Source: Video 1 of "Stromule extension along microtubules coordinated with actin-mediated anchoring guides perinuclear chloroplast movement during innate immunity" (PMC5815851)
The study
The authors use live confocal imaging of Nicotiana benthamiana leaf epidermal pavement cells to ask how stromules, thin stroma-filled tubular extensions of chloroplasts, relate to the cytoskeleton, and how this bears on chloroplast behaviour, including during immune responses.

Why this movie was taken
Earlier observations were static images, so the authors filmed stromules and microtubules together over time. Plants are a transgenic line expressing GFP-TUA6, which marks microtubules (yellow). They also express NRIP1(cTP)-TagRFP, a chloroplast transit peptide fused to a red fluorescent protein, which marks stromules and also fills the chloroplast bodies (cyan). No drug or immune trigger is mentioned for this movie. It has two separate sequences shown one after the other (148 and 164 frames), with title text on black at the start; each is a single merged view. Images were taken every 0.92 s, so the sequences cover about 2.3 and 2.5 min, played at 30 frames/s. A clock is printed at top right; scale bar 5 µm. It is not stated whether frames are single planes or projections.

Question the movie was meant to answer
How do stromules change over time, and what relation, if any, do they have to microtubules?

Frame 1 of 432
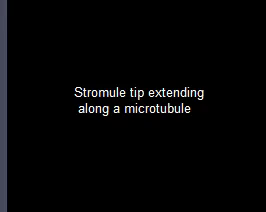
The system is the epidermal pavement cell of a *Nicotiana benthamiana* leaf, where a large vacuole presses the cytoplasm into a thin layer against the wall, bringing chloroplasts and cortical microtubules close together. Each chloroplast is bounded by a double envelope, which can be drawn out into a stromule, a thin tubule filled with stroma. NRIP1(cTP)-TagRFP is imported into the stroma, so it should show chloroplast bodies and stromules as one continuous compartment; GFP-TUA6 is built into the microtubule lattice and reports where polymer lies.

From other work, stromules extend, retract, bend and branch within seconds to minutes, and actin with myosin has been linked to their movement. Microtubules could serve as tracks for a pulling motor or as anchoring sites, or the two could simply overlap in a crowded cortex. Sampling every 0.92 s should show whether a growing tip follows a filament's path, including its bends. Actin is unlabelled here, so its share cannot be judged directly.

No cell is visible yet. The opening title announces a stromule tip extending along a microtubule, which is the authors' reading and remains to be checked. With no stated drug or immune trigger, I would expect basal stromule behaviour.

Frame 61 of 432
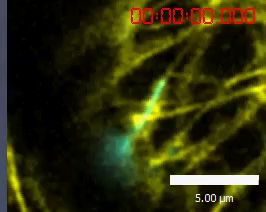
At the start of the first sequence (clock at zero), the chloroplast has already drawn part of its envelope out into a stromule about 4 µm long, so its initiation was missed. NRIP1(cTP)-TagRFP runs from the chloroplast body into a thin, nearly straight tubule, consistent with one continuous stroma. The body looks dim and diffuse, probably because it lies deeper than the cortical plane in focus.

Much of the tubule overlaps GFP-TUA6 signal, and a faint microtubule continues beyond the tip on nearly the same line, a possible path for further extension. The stromule also crosses a brighter microtubule or bundle near its base, where several filaments seem to converge. That crossing shows that not every microtubule it meets sets its direction.

The straightness suggests tension or support along the tubule, but one time point cannot separate motor-driven pulling, anchoring or chance alignment, and unlabelled actin could share this route. The test is whether the tip advances along the faint filament.

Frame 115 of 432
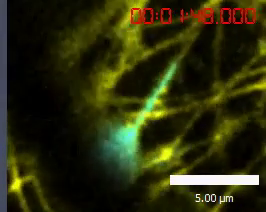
The stromule is extending in bouts along the microtubule path ahead of it. Its tip advances about 1.5 µm in the first 30 s, roughly 0.05 µm/s by the printed clock (the stated 0.92 s interval would double that). It then hovers, slipping back about half a micrometre and recovering more than once, before it slips again and ends about 1 µm ahead of its start.

The tip stays close to the line of the faint GFP-TUA6 filament seen earlier, which supports guidance over chance overlap. That filament remains visible beyond the tip during retreat, so setbacks need not mean loss of the track. Intermittent motor engagement working against membrane tension would explain this, but unlabelled actin could too.

The chloroplast's NRIP1(cTP)-TagRFP signal brightens and its stromule-side edge shifts forward by about half a micrometre, so the tubule itself gains less than the tip does. The body may be following or rising into focus. Microtubules crossing near the base rearrange while the stromule stays straight, so it probably doesn't depend on one fixed crossing.

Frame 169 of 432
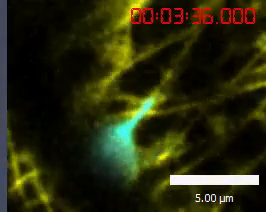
The stromule is now mostly retracting, in steps. Its tip slips back about 0.9 µm, regains about 0.3 µm, then drops roughly 1.5 µm in two further falls and from about 170 s nearly stalls, ending about 2.4 µm behind where it was. By the printed clock the average is 0.02 µm/s, but that includes long holds; the falls themselves reach 0.05 to 0.1 µm/s, at least as fast as the earlier extension. The remaining tubule is about half as long and looks slightly thicker and brighter in NRIP1(cTP)-TagRFP, as expected if stroma and envelope are drawn back toward the chloroplast.

The tubule stays straight, so it is probably still under tension. A sudden loss of all attachment should give fast recoil; the holds suggest links that slip and catch again. GFP-TUA6 signal often sits at the tip, and a faint filament still extends beyond it, so wholesale track loss is unlikely, although the tubule's angle shifts somewhat. Whether the holds are on this filament, on the crossing microtubules or on actin remains open.

Diffuse GFP-TUA6, probably unpolymerized tubulin in moving cytoplasm, swells nearby in surges and then clears. The first slip begins about 8 s before the first surge, so flow alone doesn't explain it, although surges overlap the later falls and could add to them.

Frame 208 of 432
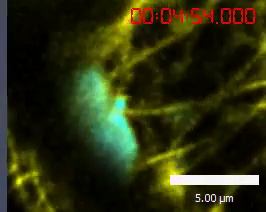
The stromule switches direction, re-extends, then snaps back to a stub. Its tubule first swings away from its original line, then thins and advances more than 1 µm in about 20 s by the printed clock, over half of it in a single 2 s interval, reaching diffuse GFP-TUA6 signal where an oblique microtubule begins. At about 260 s the tip drops back about 1.4 µm within one 2 s interval, so at no less than 0.7 µm/s, some thirty times the average of the earlier stepwise retraction. That fits sudden release of a tip attachment, with membrane tension pulling the tubule in.

The original filament fades beyond the tip just as the stromule swings, so my earlier view that track loss was unlikely now looks too strong. The microtubule may have shrunk or left the focal plane, or the tip may have shifted to another support, including unlabelled actin. The GFP-TUA6 mass is already swelling while the tip advances, about 10 s before the recoil, so moving cytoplasm could have carried the tip out as well as later dislodged it.

A short, bulbous stub then persists beside the crossing microtubules, perhaps held there. A second NRIP1(cTP)-TagRFP-filled body brightens alongside, probably a neighbouring chloroplast moving in or coming into focus, though a lobe of the same one is possible.

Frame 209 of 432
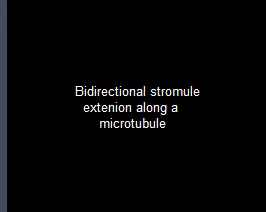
No cell is visible now, so the stromule's fate after it shrank to a stub is unknown. The first sequence ends with extension, stepwise retraction and faster collapse all seen in one stromule, which suggests a pulling or holding force that repeatedly gives way to membrane tension. Its link to a microtubule was clearer during early extension than at the end.

The title announces bidirectional extension along a microtubule, the authors' reading. It could mean one tip reversing its course, or a stromule growing both ways from a contact point. Microtubules are polar, and plants are known to have plus-end-directed kinesins and minus-end-directed kinesin-14s but generally lack cytoplasmic dynein. Opposed motors could therefore explain travel both ways on one filament, but so could antiparallel microtubules in a bundle or unlabelled actin. Active extension in each direction should draw out new tubule along GFP-TUA6 signal, whereas simple recoil would only shorten it.

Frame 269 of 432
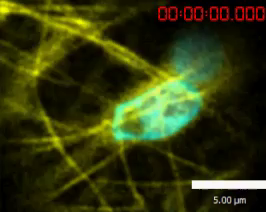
The second sequence opens (clock at zero) with a chloroplast that has no clear stromule yet, so unlike the first it may show initiation. NRIP1(cTP)-TagRFP fills an elongated body roughly 6 µm long. The dark patches inside are places that exclude stroma, probably starch grains or thylakoid stacks, though the one at the left end also carries diffuse GFP-TUA6 and could be a cytoplasm-filled dent. A dimmer, rounder body beside it is probably a neighbouring chloroplast lying deeper.

The chloroplast sits within a microtubule meshwork: a thick bundle meets its upper edge, filaments appear to cross its face, and others meet or emerge near its angular lower-left end. Those corners could mean the envelope is locally pulled or held by the cytoskeleton, but crowding in the thin cortical cytoplasm could also shape it. With so many filaments in contact, overlap alone says little. The useful test is whether a new tubule starts at one of these contacts and then follows that filament in both directions.

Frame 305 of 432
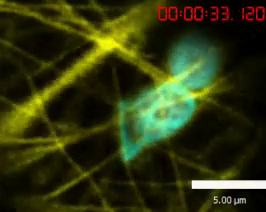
The chloroplast is probably starting a stromule from its angular lower-left end, where the envelope is being drawn into a tapered beak. That corner advances about 1.4 µm, slowly at first and mostly after 11 s at roughly 0.05 µm/s, close to the first stromule's early extension. It heads down the microtubule that already met it, supporting outgrowth from a contact site.

The rounded side of the chloroplast also straightens into a thin NRIP1(cTP)-TagRFP rim beside a stroma-poor gap. By 28 s its upper corner sharpens where a faint filament appears, roughly in line with the lower one. One microtubule may run along this rim, with pulling at both ends, but so far only the lower end clearly extends.

Meanwhile diffuse GFP-TUA6 spreads, then gathers into a thick strand, probably streaming cytoplasm. A small NRIP1(cTP)-TagRFP-positive body, perhaps a small plastid or a detached stroma-filled vesicle, rides along it for more than 7 µm in 5.5 s, about 1.4 µm/s, toward the thick microtubule bundle. The beak grows some thirty times slower and in a roughly opposite direction, which argues against simple drag by that strand, though unlabelled actin could still contribute.

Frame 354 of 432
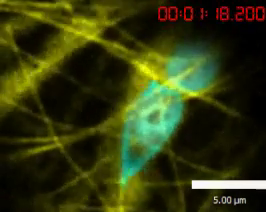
The chloroplast extends both ends of its rim in opposite directions, giving the first support for bidirectional outgrowth. From 33 to 55 s the lower beak narrows and advances about 1.3 µm (roughly 0.06 µm/s), while the upper corner sharpens and moves about 0.7 µm along the faint filament. The NRIP1(cTP)-TagRFP rim between them lengthens from about 4 to 6 µm, so simple sliding of the chloroplast can't explain it. Opposed motors on one microtubule would fit, as would separate filaments or actin.

The upper corner then loses its support. The filament ahead of it, steady for over 20 s, vanishes within about 2 s at 54 to 55 s, and the corner collapses from 56 to 60 s. That order fits loss of a track or holding point, by microtubule shrinkage or by its moving out of the focal plane. The lower beak persists, so the two holds are at least partly independent.

Streaming cytoplasm comes next: a bright GFP-TUA6 clump races past at about 4 µm/s and a diffuse strand reaches the chloroplast's side at about 62 s, too late to have dislodged the upper corner. The lower tip, by contrast, slips back at 64 s, blunts and swings sideways as the strand passes, then regrows a fine point along it, and the body turns with it. A new corner forms near the thick bundle. Cytoplasmic or actin-based pulling is more plausible in this later phase.

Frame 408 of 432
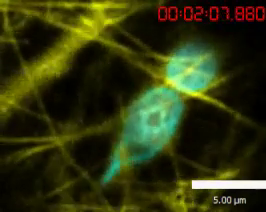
The chloroplast turns its broad beak into a true stromule, then switches that stromule to a new microtubule. The lower tip first advances about 1 µm in 11 s (roughly 0.09 µm/s) along the near-vertical GFP-TUA6 filament and holds for about 20 s while drifting off that filament's line by over half a micrometre. At 111 s it drops back almost 1 µm within one 0.92 s interval and blunts, as expected if a tip attachment gives way. The filament itself stays in place, so the stromule lost its grip rather than its track.

From 115 to 119 s the blunt end shoots out as a slender tubule more than 2 µm to the side, at about 0.6 µm/s, and stops on an oblique microtubule. No filament is clear along that short path, and diffuse tubulin, probably streaming cytoplasm, flares on the chloroplast's other side at the same time, so actin-based pulling or flow could have carried it. Once there, the tip stays beside the oblique microtubule and slides about 1 µm back along its line while the tubule shortens and turns. That microtubule therefore probably serves as a sliding support, although the tubule meets it at an angle rather than lying on it.

The upper corner briefly points at the thick bundle, then rounds off by 103 s, and the body relaxes to an oval. Only one end now extends, so bidirectional outgrowth was transient.

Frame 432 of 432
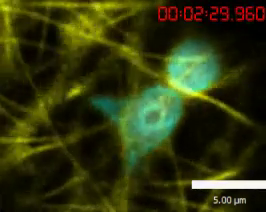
The stromule loses its hold, swings round and grows out on a new side, while the chloroplast's lower end reattaches. From 128 to 136 s its tip stays near the oblique microtubule, shifting back and forth along it by up to about 1 µm and stretching again. It then blunts, and between 137 and 138 s the whole tubule snaps into a rounded lobe against the chloroplast, losing 2 to 3 µm in one 0.92 s interval, as expected when a tip attachment releases under membrane tension. Diffuse tubulin, probably moving cytoplasm, fills in around the tubule in the preceding seconds and might have dislodged it. The near-vertical microtubule still crosses the lobe's base and may act as a pivot.

The lobe then tapers and advances about 2.5 µm in 11 s (roughly 0.2 µm/s on average, faster in the first half). This beats the slow outgrowths along microtubules, though the earlier sideways jump was quicker still. Its tip passes one microtubule early on, but no clear GFP-TUA6 filament lies along its later path, which leads toward shifting diffuse tubulin. Actin-myosin pulling or flow therefore seems likelier here than microtubule guidance, though a deeper filament could be missed.

In the last 4 s, the lower end draws a new point about half a micrometre long along the near-vertical microtubule, so two sites are active again. The two sequences support microtubules as intermittent tracks or anchors, but not as the only support.

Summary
Chloroplasts here draw their envelope into stroma-filled stromules, probably when something pulls or holds the tip against membrane tension. In the first sequence, a stromule already about 4 µm long gained about 1.5 µm along a microtubule path by 30 s, then faltered. By 3:36 it had retracted in steps to about half its length. It then swung aside as its original filament faded, regrew more than 1 µm, and at about 4:20 snapped back to a stub within one 2 s interval.

In the second sequence, a chloroplast without a clear stromule drew out a beak along a microtubule, mainly after 11 s. From 33 to 55 s its two ends moved apart, lengthening the rim between them from 4 to 6 µm. The filament ahead of the upper end then vanished, and within a few seconds that end collapsed. The lower beak slipped at 111 s, shot sideways to an oblique microtubule by 119 s and slid along it. It collapsed in under 1 s at 138 s and regrew on another side, while the lower end sharpened again by 150 s.

The first clock advances about 2 s per frame, against the stated 0.92 s. If the stated interval is right, first-sequence times are roughly halved and speeds doubled.

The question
The movie answers the first half clearly and the second partly. Stromules start, extend, pause, retract, collapse and change direction within seconds to minutes. Extension along a microtubule is best supported in frames 61–115, where the tip follows a filament visible ahead of it, and in frames 269–305, where a beak grows down a filament already touching the chloroplast. Frames 305–354 support brief bidirectional extension, though a single shared microtubule is not proven; there, loss of the filament just before the upper end's collapse is the movie's best hint that a microtubule was holding it. Slow outgrowth on filaments ran at about 0.05 to 0.09 µm/s, whereas sideways moves without a clear filament (frames 394–398 and 420–432) ran at about 0.2 to 0.6 µm/s, so a second force is likely. With neither disruption nor labelled actin or motors, this movie cannot show that microtubules are required or generate force. In the same study's inhibitor movie, the stromules present at the start are largely gone by 15 to 20 min in amiprophos-methyl or oryzalin, while the mock-treated chloroplast still has them at 39 min, which supports a need for microtubules. Isolated chloroplasts can also form stromules when given a cell-extract fraction (PMC4739594), so pulling inside an intact cell may not be the only route.

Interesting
1. Retraction is stepwise in frames 115–169 but abrupt at frames 191–192, 389–390 and 418–419, each lasting a single interval. Tip links may slip and catch before releasing completely. I am confident in the two behaviours but less so in the cause. Laser-cutting tubules and measuring recoil, with candidate motors or tethers labelled, would test it.

2. Diffuse GFP-TUA6, probably moving cytoplasm, shifts near some collapses and reorientations (frames 186–192, 338–354, 414–419). Streaming might dislodge tips or carry them to new supports. Confidence is low: the first retraction began before the signal swelled, and the upper end in the second sequence collapsed before the strand arrived. Imaging actin and a free cytosolic marker together, with and without an actin or myosin inhibitor, would separate flow from pulling.

3. The upper end's filament disappears about 2 s before that end retracts (frames 327–334). The microtubule may have shrunk and dropped its cargo, or both may have left the focal plane. Confidence is low to moderate, since it happened once. Filming a plus-end marker such as EB1 with stromules in three dimensions, and counting how often filament loss precedes collapse, would test it.

